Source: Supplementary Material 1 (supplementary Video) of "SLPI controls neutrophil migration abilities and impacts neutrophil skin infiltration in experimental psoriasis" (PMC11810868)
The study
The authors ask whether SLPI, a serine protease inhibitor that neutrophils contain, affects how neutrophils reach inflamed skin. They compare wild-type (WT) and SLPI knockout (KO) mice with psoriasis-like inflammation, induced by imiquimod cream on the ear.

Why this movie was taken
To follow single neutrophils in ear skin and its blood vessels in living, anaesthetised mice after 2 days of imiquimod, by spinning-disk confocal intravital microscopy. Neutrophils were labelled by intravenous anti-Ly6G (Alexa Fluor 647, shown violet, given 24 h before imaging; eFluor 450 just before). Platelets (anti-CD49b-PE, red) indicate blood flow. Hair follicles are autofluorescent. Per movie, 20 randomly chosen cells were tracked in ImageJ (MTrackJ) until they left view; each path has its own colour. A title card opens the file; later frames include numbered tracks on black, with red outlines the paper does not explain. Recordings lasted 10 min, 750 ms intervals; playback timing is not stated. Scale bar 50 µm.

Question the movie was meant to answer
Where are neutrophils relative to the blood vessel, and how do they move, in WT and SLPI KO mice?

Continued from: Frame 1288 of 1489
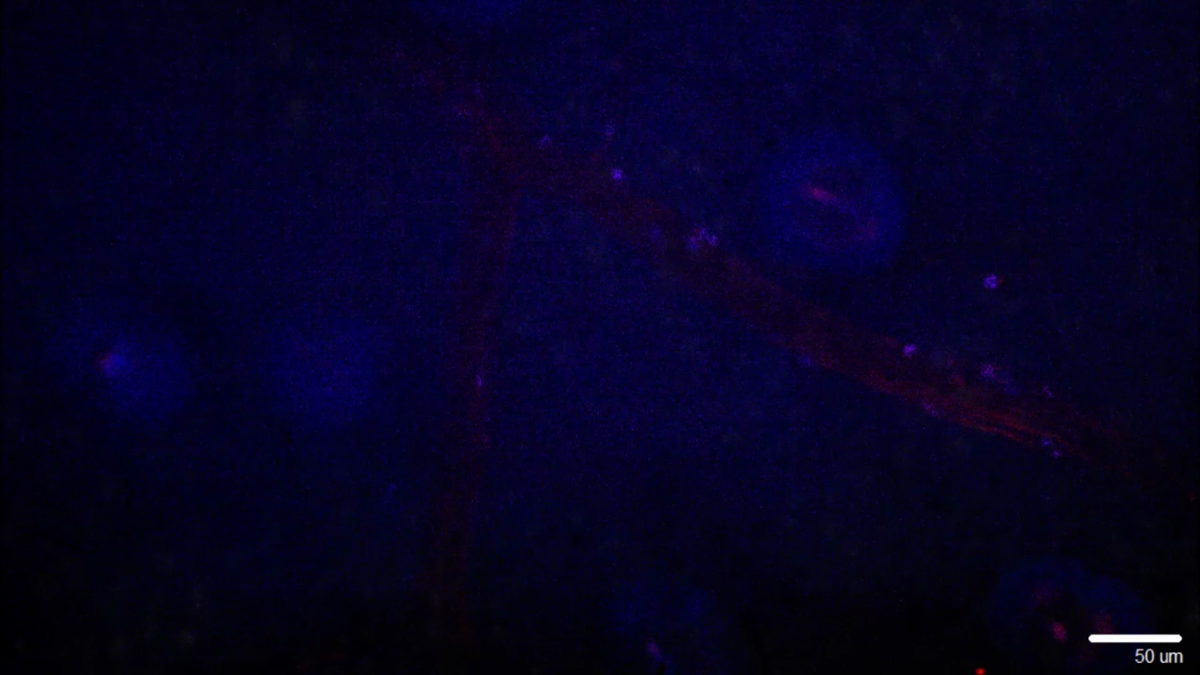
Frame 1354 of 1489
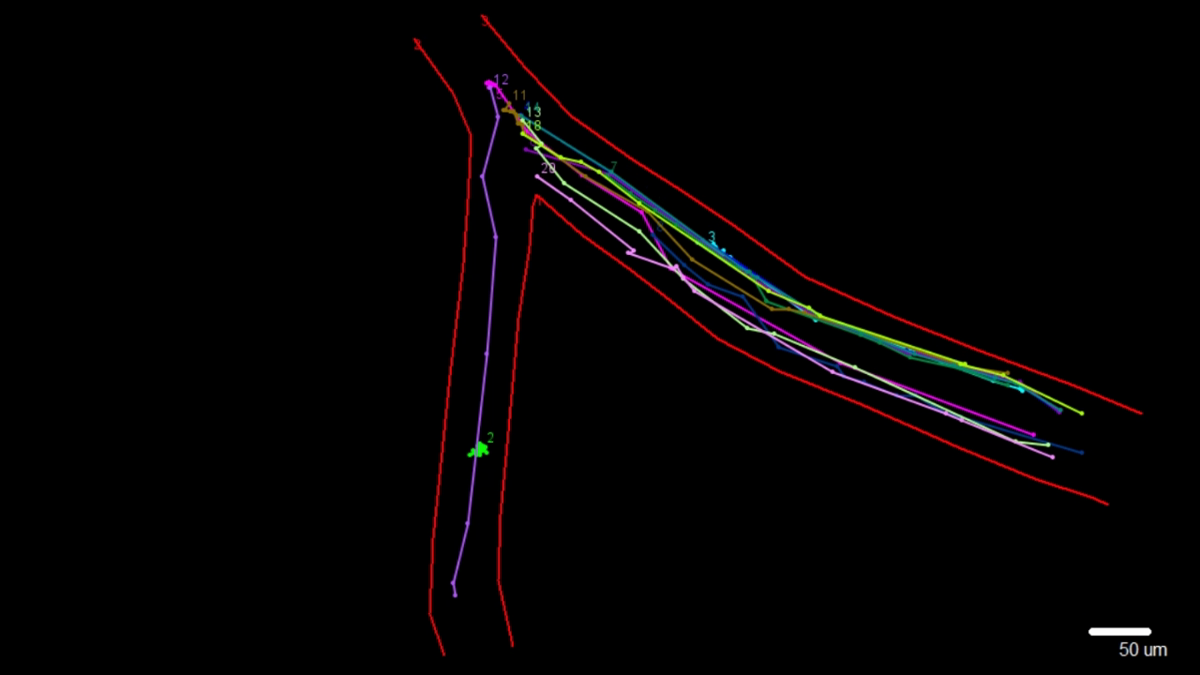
SLPI-knockout neutrophils mostly pass through the vessel without holding the wall for long. Neutrophils 13, 18 and 20 run from the far right branch to the fork, with short, unequal steps between long ones. If this section also spreads the 10 min recording over about 100 track positions, 13 averages about 5–7 µm/s, far above crawling and suggestive of rolling or repeated tethering. Neutrophil 12 climbs the other branch to the same fork, which supports my reading of two venular branches draining together.

Only a few resist the flow. Neutrophil 3 arrives quickly, then jitters in place while others overtake it, and 2 hardly moves in the other branch, so firm arrest, probably through integrins, remains possible without SLPI.

Every path drawn so far stays inside the outlines, unlike in the wild-type mouse. This refines my "bind but cannot cross" reading: few cells may stay arrested long enough to attempt crossing. Faster flow, weaker skin chemokine cues or cell selection could produce the same contrast, since the outlying neutrophil is not tracked.

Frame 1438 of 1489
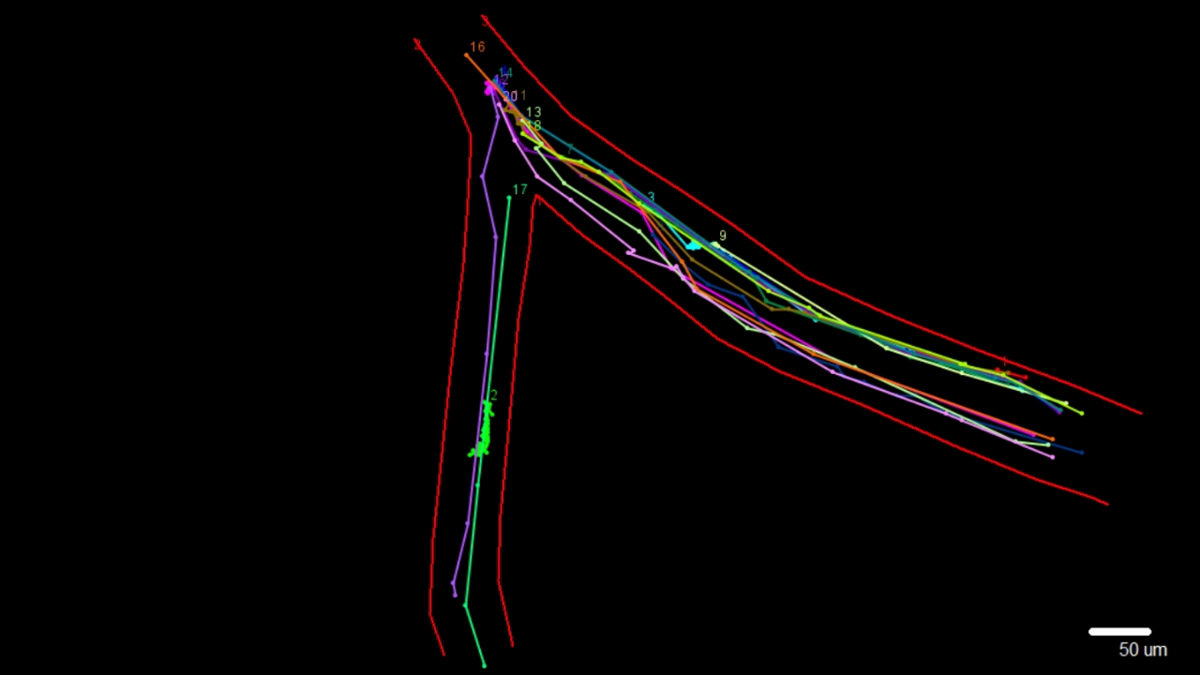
SLPI-knockout neutrophils keep streaming toward the fork, and even the slow ones are not permanently fixed. Neutrophil 3 jitters on the wall, then slips about 50 µm downstream, consistent with bonds failing under flow. Neutrophil 2, which hardly moved earlier, advances about 40 µm toward the fork in small, dense steps. On the 10 min timing that is about 4–6 µm/min over its whole track, a crawling rather than a rolling pace. One cell at the fork barely moves, so lasting adhesion is still possible without SLPI.

New arrivals travel fast. Neutrophil 16 crosses the right branch and passes the fork, while 17 overtakes 2 with a final step of about 240 µm, or 160 µm by the tissue images' scale bar. If its points are about 6 s apart, it averaged at least 25–40 µm/s, fast enough for quick rolling or partly free carriage by blood.

No path leaves the outlines, so neutrophils are captured and released without visible exit. Because all readable numbers, up to 20, lie inside, the authors may have sampled only vessel cells here, and missing dermal tracks alone cannot prove poor crossing.

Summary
Neutrophils enter inflamed skin by being caught on venule walls under flow, arresting, crossing the wall and crawling through the dermis. This movie shows the steps on either side of crossing, not crossing itself.

In the wild-type ear (tissue frames 541–739, tracks 742–937), Ly6G-labelled neutrophils occupied both the platelet-marked vessels and the surrounding dermis. Vessel cells alternated between downstream jumps and holds, as expected when adhesive bonds form and break. Cells 28 and 29 crawled along side branches in the tissue and the tracks alike. Most dermal cells took short, winding paths, consistent with interstitial crawling.

In the SLPI-knockout ear (tissue 1090–1288, tracks 1291–1489), visible neutrophils lay mostly on or beside the vessel or along thin capillaries. Many ran through towards the fork; cell 3 held and then slipped on, and cell 2 crawled. Wall capture and slow movement therefore persist without SLPI, and no tracked cell left the outlines, which probably mark vessel walls. Frames 1–538 and 940–1087 show only cards or transitions, so they add no cell behaviour.

The two sections of each genotype carry different scale bars for the same field, so distances are uncertain by about one and a half times. Dermal speeds make sense only if track points are several seconds apart, not 750 ms, so most vessel cells averaged speeds typical of rolling rather than of free flow.

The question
Partly answered. Wild-type neutrophils are both inside the vessels, moving by stops and jumps or crawling, and outside them, crawling locally (541–739, 742–937). Knockout neutrophils are mostly in or beside the vessel and usually pass along it, with a few slow or held (1090–1288, 1291–1489). This suggests that SLPI supports neutrophil entry into skin, probably at or before wall crossing.

The movie does not prove this. It shows one field per genotype, no crossing, possible sampling by compartment, and different vessel geometry. Flow, chemokine supply and skin-derived SLPI could also contribute. In earlier work, SLPI-null neutrophils did infiltrate psoriatic skin in a mouse model (PMC4928128), so entry is unlikely to be abolished. The antibody-timing groups could not be separated reliably here.

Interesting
1. Knockout neutrophils 1, 3 and 9 lie along the same outer side of the right branch (1438), 15 stops there too (1468–1489), and neutrophils repeatedly occupied that side in tissue frames. Local adhesion molecules, chemokines or low shear could make this a capture site. Low-to-moderate confidence: few cells. Stain ICAM-1 and selectins, and map flow and repeated arrests.

2. Wild-type neutrophil 26 was released, travelled 50–70 µm in two steps and nearly stopped again (925–937). It may stay primed for recapture. Moderate confidence in the motion, low in the mechanism. Image faster and block P-selectin, LFA-1 or Mac-1 separately.

3. Wild-type neutrophil 29 crept up a side branch where platelets clustered, then entered the main venule, reversed and moved downstream (541–739, 742–937). Crawling may therefore end in return to flow as well as in exit. Moderate confidence in the path, low in its meaning: its depth is unknown. Label the endothelium, take z-stacks and follow where crawling cells go, with and without platelet depletion.

